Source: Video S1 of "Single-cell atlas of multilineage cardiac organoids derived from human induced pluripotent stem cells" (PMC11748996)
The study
The authors make heart muscle cells (cardiomyocytes) from human induced pluripotent stem cells (hiPSCs), grow them either as flat 2D cultures or in a 3D collagen-Matrigel gel, alone or mixed with endothelial and smooth muscle cells, and compare the resulting cells by single-cell RNA sequencing, imaging and transplantation into rats.

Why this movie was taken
It is part of the basic description of the starting 2D cultures. It shows hiPSC-derived cardiomyocytes on day 21 of monolayer differentiation (CHIR99021, then IWP2), with no other treatment. Cells are loaded with the calcium dye Fluo-4 AM (green, brighter when calcium inside the cell rises). Single panel, time-lapse confocal fluorescence; the methods name an Opera Phenix system for calcium imaging. The culture is not purely cardiomyocytes, and the dye does not distinguish cell types. The frame interval and total duration are not stated, and no clock or scale bar is visible in the frames supplied.

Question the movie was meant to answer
Does the calcium signal in these cells change over time, and if so, where in the field and with what pattern?

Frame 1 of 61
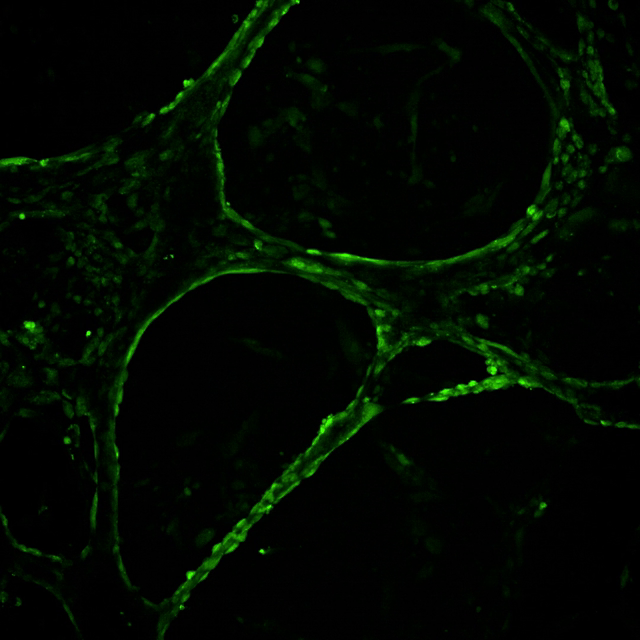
By day 21, these hiPSC-derived cardiomyocytes have probably pulled their monolayer into a network of cords, since beating sheets often compact and tear into bundles. Elongated cells line up along the strands and meet at broad junctions, around large openings that hold only a few dim, scattered cells, possibly non-myocytes lying on the dish below the focal plane.

In cardiomyocytes generally, an action potential opens L-type calcium channels, and the entering calcium triggers further release from the sarcoplasmic reticulum through ryanodine receptors. Calcium then binds troponin and the cell shortens, until SERCA and the sodium-calcium exchanger clear it. Gap junctions pass the excitation on, so a connected strand can fire almost as one. At this age the cells are usually immature and often pace themselves. Fluo-4 will show whether these cords do so, and whether they fire together or separately.

For now, every strand carries moderate Fluo-4 signal, strongest along cord margins, in the thin cords and in some rounded cells. No strand stands out as wholly lit, which would fit rest between beats, but one frame cannot establish that. Dye loading, tissue thickness and the optical section also set brightness, and the rounded cells may be stressed or dying, so only change over time will report calcium activity.

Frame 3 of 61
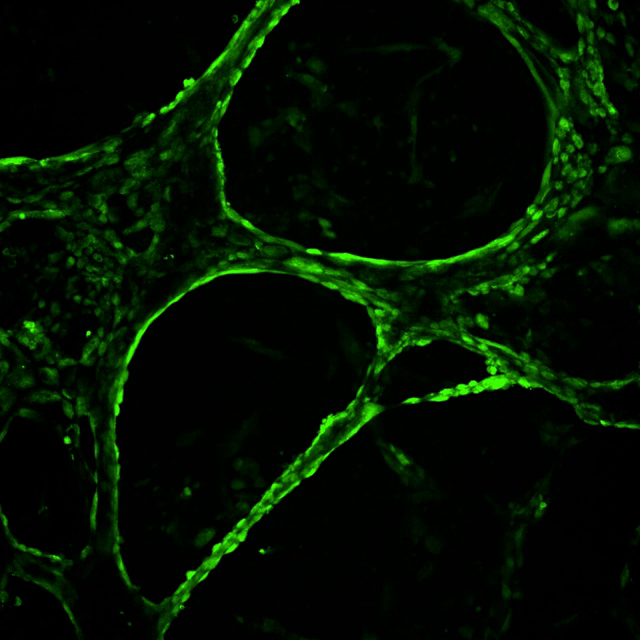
The cardiomyocyte network has probably fired as one, because Fluo-4 signal climbs in nearly every cord and junction together, in two similar steps, with no front seen travelling from one region to another. The thin beaded strand, the cord margins and many cells within the broad junctions all brighten. The likely basis is an action potential spreading through gap junctions faster than these frames can resolve, with calcium entry and sarcoplasmic reticulum release raising calcium in each cell.

Most of the dim cells inside the upper opening end only slightly brighter, after a brief flicker that the cords do not share. That argues against a simple increase in illumination and fits non-myocytes or uncoupled cells. A few cells in the lower opening and a faint strand beyond the cords do brighten, so some outlying cells may be coupled or active on their own.

Neither the cords nor the junction cells visibly move yet, so the signal reports calcium without detectable shortening. The earlier frame now reads as near resting calcium.

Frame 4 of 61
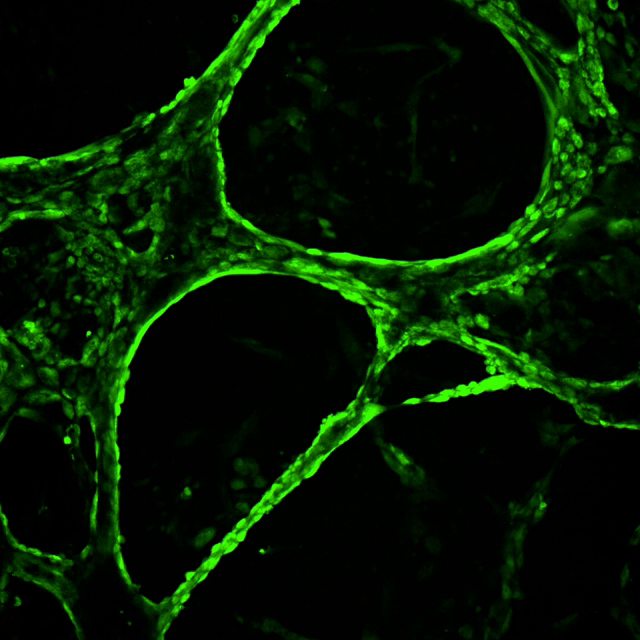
The cardiomyocytes are still on the upstroke of the same calcium transient, with entry and sarcoplasmic reticulum release still outpacing removal. Fluo-4 rises again along all the main cords, and cells inside the broad junctions that were barely visible now stand out. The thin beaded strand and parts of the cord margins are near the top of the display range, so their true peak may be hidden.

The beaded strand and the diagonal cord brighten together, although the bridge joining them stays thin and dim. Excitation may cross that bridge or reach the strand from its other end; with no visible delay, the frames cannot say. Cells in the upper opening still hardly change, which further supports their being non-myocytes or uncoupled.

Junction cells shift slightly while the cords keep their course, consistent with early contraction in strands held under tension at their ends. In immature cardiomyocytes generally, sparse T-tubules slow the calcium rise, which may help spread this upstroke over several frames.

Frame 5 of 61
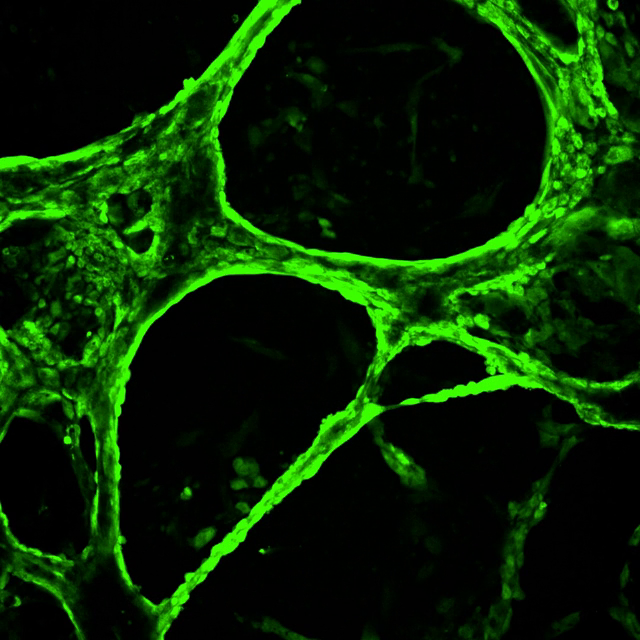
The cardiomyocytes are still gaining calcium, so release and entry appear to outpace SERCA and the exchanger across the whole network. Fluo-4 rises again in every cord. The beaded strand is now largely saturated and the diagonal cord and brightest margins partly so, and dimmer cells report the rise best. Among these, cells packed in both broad junctions brighten clearly, and thin, sheet-like cells beside the right-hand junction emerge from near darkness.

Outlying cells join in: the small cluster in the lower opening, the short strand below the bridge and the faint strand beyond it all brighten in step with the cords. This shared timing suggests they are cardiomyocytes coupled through contacts outside the focal plane, although independent activity remains possible until another beat is seen. The first note's non-myocyte guess therefore now fits mainly the upper opening, whose cells gain only about a quarter while the cords roughly double.

Small gaps in the left junction change shape and appear slightly wider, and the right wall of the upper opening is drawn a small fraction of a cell width into the opening. Contraction is probably pulling on both.

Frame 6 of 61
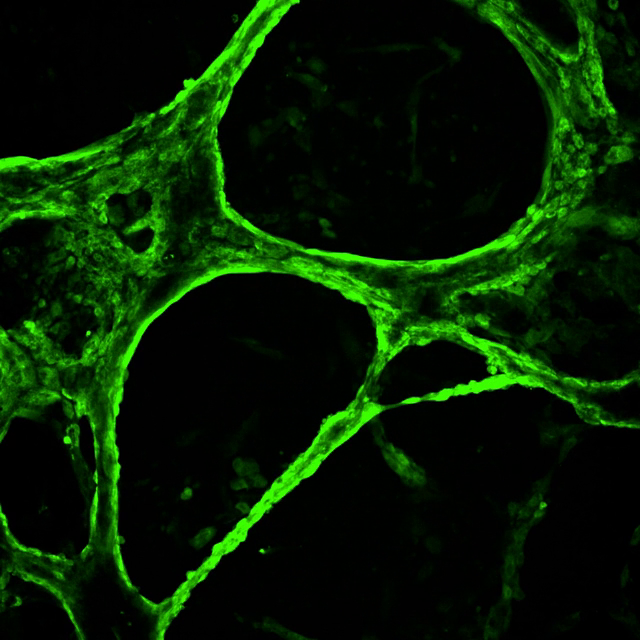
The cardiomyocytes lose calcium signal unevenly across the network. The left junction keeps about 85% of its frame 5 rise, while cells along the right wall of the upper opening and beyond the right junction keep only about half. Played forward, the right side clears calcium first, through SERCA and the exchanger. If successive frames sample different beats, each a little earlier, this is instead an upstroke that has advanced further on the left.

Two signs favour an upstroke. Nuclei in the left junction are dimmer, relative to their cytoplasm, than at similar brightness during the rise; in human stem-cell-derived ventricular myocytes, nuclear calcium rises and falls more slowly than cytosolic calcium (PMC6466844). The right wall and the cells beside the beaded strand have also returned to their resting positions, although much of the calcium rise remains. Early in a beat, calcium is high before the cell shortens.

The outlying strands dim with the cords, strengthening the case for shared excitation. All upper-opening cells dim slightly, even those far from the cords, so this may be a small brightness fluctuation rather than weak transients.

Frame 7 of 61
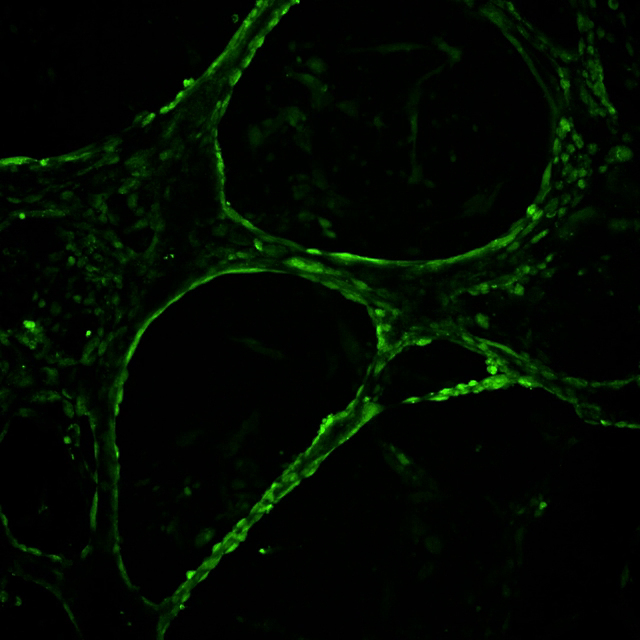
The cardiomyocytes show near-resting calcium one interval later. Fluo-4 collapses in both junctions, the cords and the outlying strands together. The diagonal cord and beaded strand also leave saturation, so their apparent lag was at least partly clipping. Cells in the upper opening hold steady, which argues against lost illumination and for their being non-myocytes or uncoupled.

In the left junction, many cells change from bright rings around dark centres to dim filled ovals, probably nuclei. The ovals stand out about as much as they did before the rise, so they mostly show dye held in nuclei rather than nuclear calcium still draining. The rings a frame earlier mean that cytoplasm was then ahead of the nuclei, as on an upstroke.

Cardiac transients usually rise faster than they decay, yet this one climbed over several frames and dropped abruptly. Frames spaced too widely may be sampling different beats, so my frame 4 explanation for a slow upstroke now looks weaker. A few rounded cells stay bright, perhaps stressed and calcium-loaded.

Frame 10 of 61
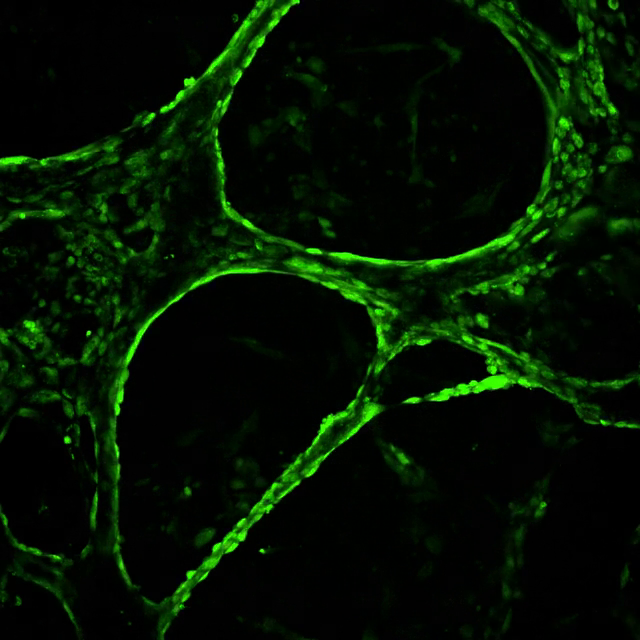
The cardiomyocyte network has begun another rise in calcium, so the activity repeats, as expected of cells that pace themselves, though the pacemaker site is not visible. Fluo-4 barely changes at first, then climbs more steeply across cords and junctions together, again without a visible front. The beaded strand saturates most where it meets the right junction, although that end is no brighter than the middle of the strand at rest. Its cells therefore gain more signal for the same beat, through a larger local transient or a difference in timing too fine to resolve.

The short strand below the bridge and the faint strand beyond it brighten with the cords a second time. Repeated shared timing makes independent activity less likely and favours electrical coupling, while most upper-opening cells flicker slightly without following the climb.

The same slow climb has returned, with the signal above rest roughly doubling at each frame. A real release rarely accelerates like that, whereas a calcium decay read backwards would: sampling once per slightly less than a beat catches each beat a little earlier. My earlier single-beat account, including the rapid clearance, therefore looks doubtful, though it cannot be excluded without the frame interval.

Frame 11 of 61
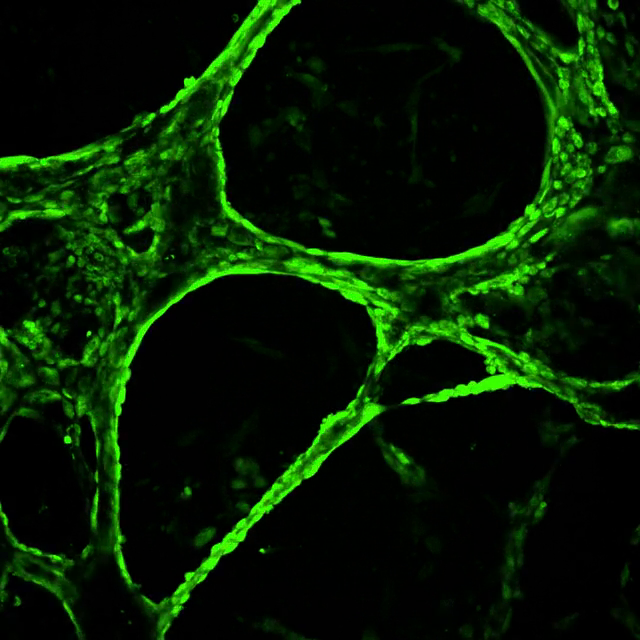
The cardiomyocytes are deeper into the second transient. Fluo-4 rises again in the cords, both junctions and the outlying strands, still without a visible front. The beaded strand is now saturated along about half of its bright area, most toward its right end, so that end's lead lasts into this frame.

A gap in the left junction opens more clearly as its bordering cells brighten and shift. On the far side, the right wall of the upper opening moves a small fraction of a cell width into the opening. Similar movements came with the first rise, so the repeat strengthens the case for contraction, with calcium on troponin letting myosin pull on this tissue. The cords, probably held taut at their ends, move very little.

The upper-opening cells do not join in, and some look slightly dimmer, further evidence against an illumination change or much stray light from the cords. The core of the right junction also stays dark between bright margins, perhaps because dye penetrates thick tissue poorly or few cells there lie in focus, so its darkness need not mean inactivity.

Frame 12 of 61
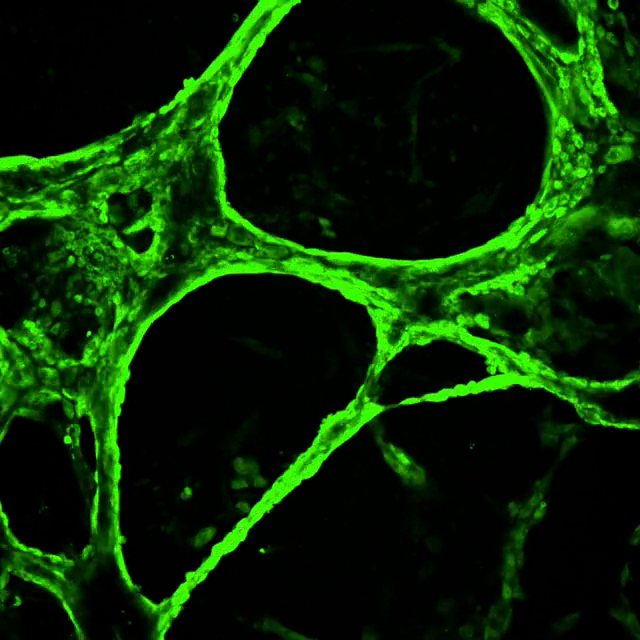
The cardiomyocytes carry still more calcium, with the second transient now at least as high as the first. Fluo-4 rises strongly through the left junction, and the diagonal cord joins the beaded strand near saturation. The lower-opening cluster, short strand, faint strand and sheet-like cells beside the right junction rise in step, which strengthens the case for one coupled network. The upper opening stays flat.

In the middle of the left junction, signal fills in around several ovals that looked brighter than their surroundings a frame ago, leaving some with darker centres. If those ovals are nuclei, their cytoplasm has gained more than they have. A real upstroke could do this, but nuclei standing out beforehand would also fit late decay, when nuclear calcium lingers. That modestly favours each frame sampling an earlier point in a beat, although retained nuclear dye or a focal shift could look similar.

The gaps there stay open, consistent with sustained pull. The right wall of the upper opening and the cells beside the beaded strand, however, already ease back toward rest while calcium is still climbing. Shortening normally follows calcium, so this order also fits beats sampled backwards.

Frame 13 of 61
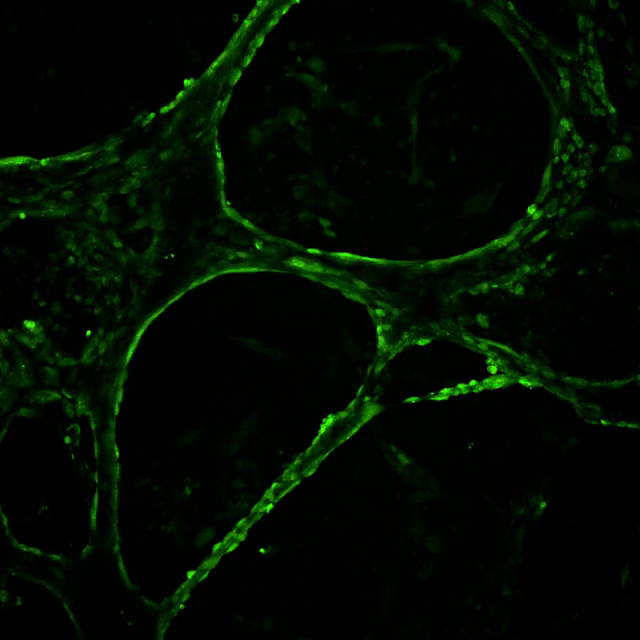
The cardiomyocyte network is back near resting calcium, the second abrupt fall after a gradual climb. Fluo-4 collapses in the cords and both junctions, and the outlying strands and sheet-like cells nearly vanish with them, which further supports shared excitation. The fall is not quite even: the left junction and its cords keep nearly a tenth of the rise, while the right side is at its floor, the same left-right order as in frame 6.

SERCA and the exchanger could have cleared this calcium within one interval, a little more slowly on the left. A frame taken slightly earlier each beat would instead step back across the upstroke, catching excitation that has just begun on the left. Nuclei in the left junction again look dim for the cytoplasmic signal around them, as expected when cytoplasm has only started to rise. The second reading is therefore favoured.

The left junction's gaps lose their open, sharp outlines and the right wall is back at rest, so myosin's pull is absent here. Upper-opening cells dim only slightly while the cords collapse; lost illumination is therefore unlikely.

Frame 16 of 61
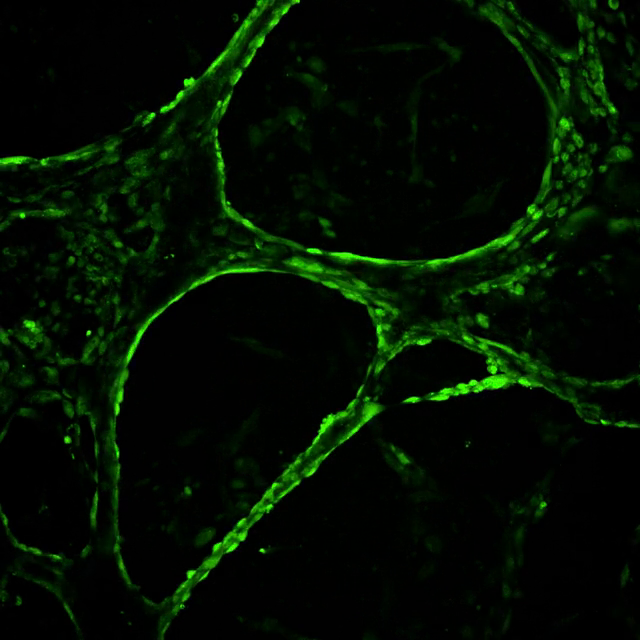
The cardiomyocytes are entering a third calcium rise, with the network near its floor for about one more frame, lifting slightly, then climbing more steeply. Cords, junctions and the beaded strand brighten together, and the sheet-like cells and faint outlying strand reappear with them, further supporting a shared rhythm through electrical coupling. Most upper-opening cells stay flat again.

The cycle has now returned about every six to seven frames, which suggests steady automaticity, probably from the immature cells' own pacemaker currents and calcium cycling. If sampling misses whole beats, however, this interval is not the true beat period.

Early in this rise, many cells in the left junction and along the upper opening's right wall again appear as filled ovals, probably nuclei. Lingering nuclear calcium late in decay would look like this, modestly favouring reversed sampling, though nuclear dye retention explains it too. The cords hardly move, so renewed contraction is not yet clear.

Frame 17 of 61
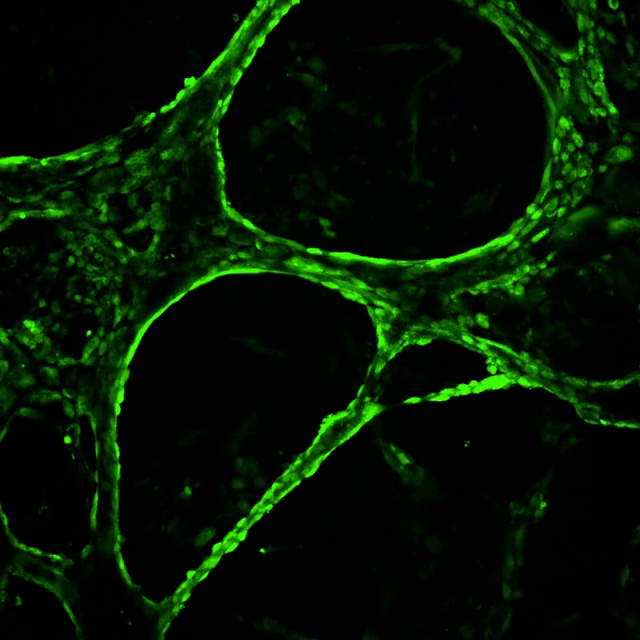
The cardiomyocytes carry more calcium for this third rise, repeating the same sequence as before. Fluo-4 climbs together along the cord margins, through both junctions and in the outlying strands, still with no visible front. The beaded strand again saturates most toward its right end, now for the third time, though that end is no brighter than the middle at rest. Such a fixed order fits a lasting local difference in transient size, cell packing or calcium removal, though a consistent firing order too fast to resolve is not excluded.

In the short strand below the bridge, the dim tissue around its bright elongated core gains signal. If that core is a nucleus, the surrounding cytoplasm is catching up with it, as in the left junction during the second rise. A true upstroke or sampling progressively earlier in decay would both produce this.

A gap in the left junction again gains clearer borders, consistent with renewed myosin pull, though brighter rims alone could sharpen it. Upper-opening cells remain flat, so they still appear uncoupled or non-myocyte.

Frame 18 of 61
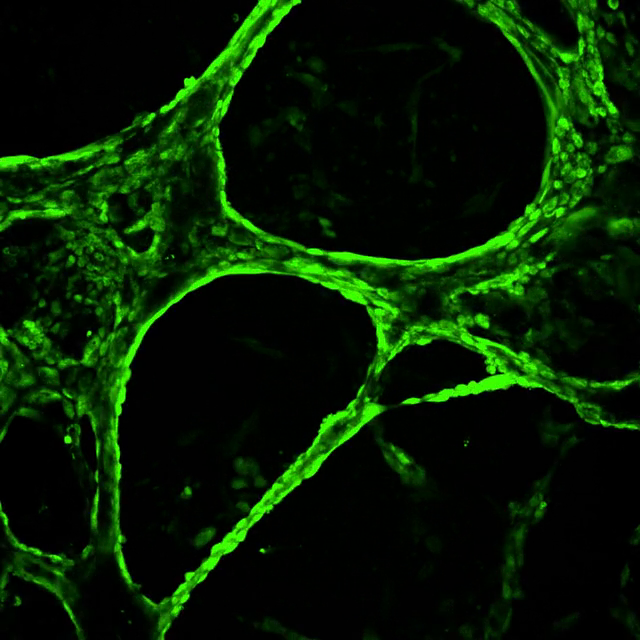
The cardiomyocytes continue the third calcium rise, with Fluo-4 climbing steeply in all cords and both junctions at once and no front visible. Much of the beaded strand is now saturated, so weaker-signal cells report the change better.

In the right junction, rounded cells between the upper cord and the inner strand emerge from near darkness. Part of this dim tissue therefore does cycle its calcium, supporting the view that its darkness reflects depth or dye loading; the very centre stays dark and unresolved.

The lower-opening cluster brightens with the cords for a third time, and the bright rounded body near it also gains signal, so it probably shares the network's rhythm despite looking bright throughout. The thin, faint cells elsewhere in that opening hardly change and may lie outside it. The upper-opening cells stay flat.

In the left junction, gaps become larger and better outlined as their bordering cells shift, and the right wall of the upper opening moves inward, so brighter rims alone no longer explain the change. Repeated myosin pull is the likelier cause.

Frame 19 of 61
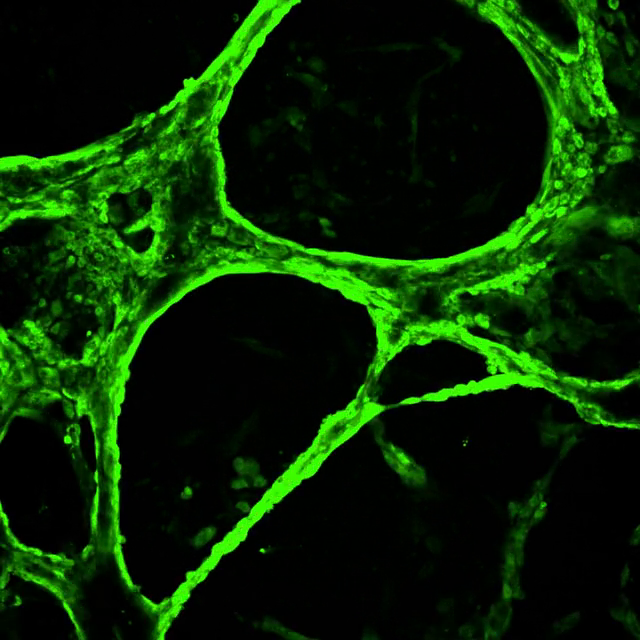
The cardiomyocytes are now high on the third calcium rise, at about the level reached in frames 5 and 12. If this is close to the top, the cycle repeats about every seven frames, which supports steady pacing, though not the true beat rate if whole beats are being missed. Fluo-4 climbs in all the cords together and much of the diagonal cord is now saturated, so the lower-opening cluster, short strand and sheet-like cells report the rise better. The upper opening stays flat.

In the left junction, cytoplasm brightens around several ovals, leaving dark-centred rings where the probable nuclei lie. The cytoplasm is therefore gaining more signal than the nuclei, as in the second rise; this fits a true upstroke or sampling closer to the peak of each beat.

The gaps there stay wide, and a dim cell shows within the upper one, so myosin is probably still pulling on their borders. The right wall of the upper opening and the cells beside the beaded strand, by contrast, slip most of the way back to rest although calcium is at its highest. Shortening that leads calcium is the wrong order for a heart cell, which again favours beats sampled backwards.

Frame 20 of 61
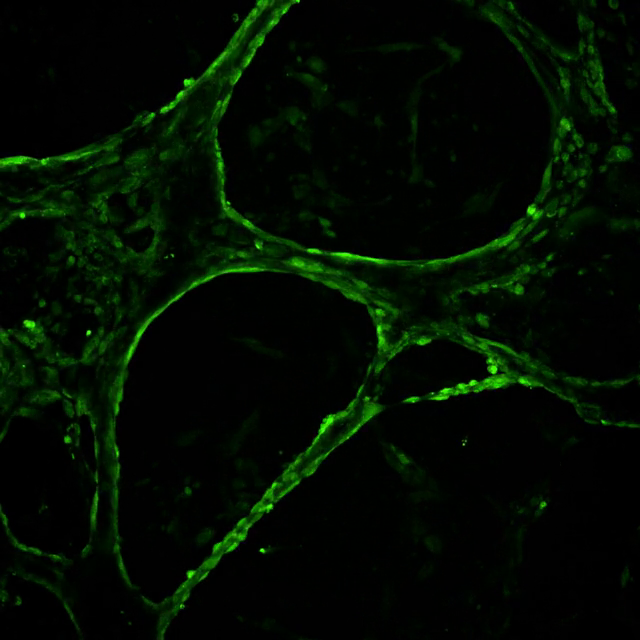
The cardiomyocyte network drops back near resting calcium, its third abrupt fall and seven frames after the second. That regularity supports steady pacing in the electrically coupled cords. The left junction and its cords keep about 15% of the rise and the right side only about 5%, the same left-right order as in frames 6 and 13. The sheet-like cells and faint outlying strand nearly vanish with the cords, as before.

The beaded strand and diagonal cord again resolve into filled ovals, probably nuclei, which stand out whenever calcium is low because they retain dye. In the left junction, though, nuclei are dimmer against their cytoplasm than at similar brightness during the climb. Cytoplasm leading the nuclei is what an upstroke gives and the reverse of decay, so this fall is better read as sampling back across the upstroke than as rapid clearance by SERCA and the exchanger.

The left junction's gaps lose their rounded outlines and the right wall stays at rest, consistent with myosin not pulling. Dim cells in the upper opening hold steady, while the lower-opening cluster falls with the cords. A few rounded cells beside the beaded strand stay relatively bright, possibly calcium-loaded or dye-rich.

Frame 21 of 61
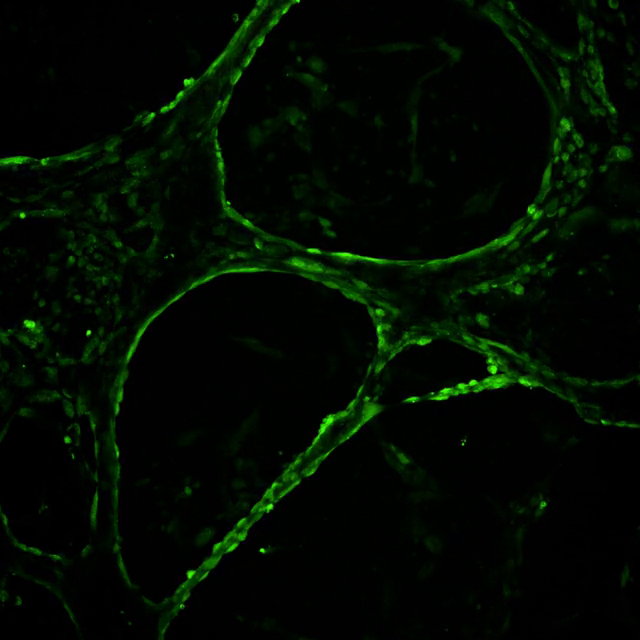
The cardiomyocytes are not quite in step across the network: those in the left junction and its adjoining cords lose the last of their calcium signal now, while the beaded strand, diagonal cord and right junction, already near their floor, hardly change.

The left side also kept more signal than the right in frames 6 and 13, so this regional difference is a fixed feature of every fall so far. It allows two readings. Played forward, left-side cells clear calcium more slowly, perhaps through weaker SERCA or exchanger activity. If sampling steps back through successive beats, frame 20 instead caught an upstroke already begun on the left but not yet on the right, and this frame falls just before it; excitation would then reach the left first. Nuclei that lag their cytoplasm, and tissue still at its resting position, during these falls favour the second reading. Neither locates a pacemaker.

As the left junction's cytoplasm darkens, separate ovals regain their resting prominence, supporting nuclear dye retention at rest. Its lower gap loses definition mainly because its borders dim. Upper-opening cells stay flat.

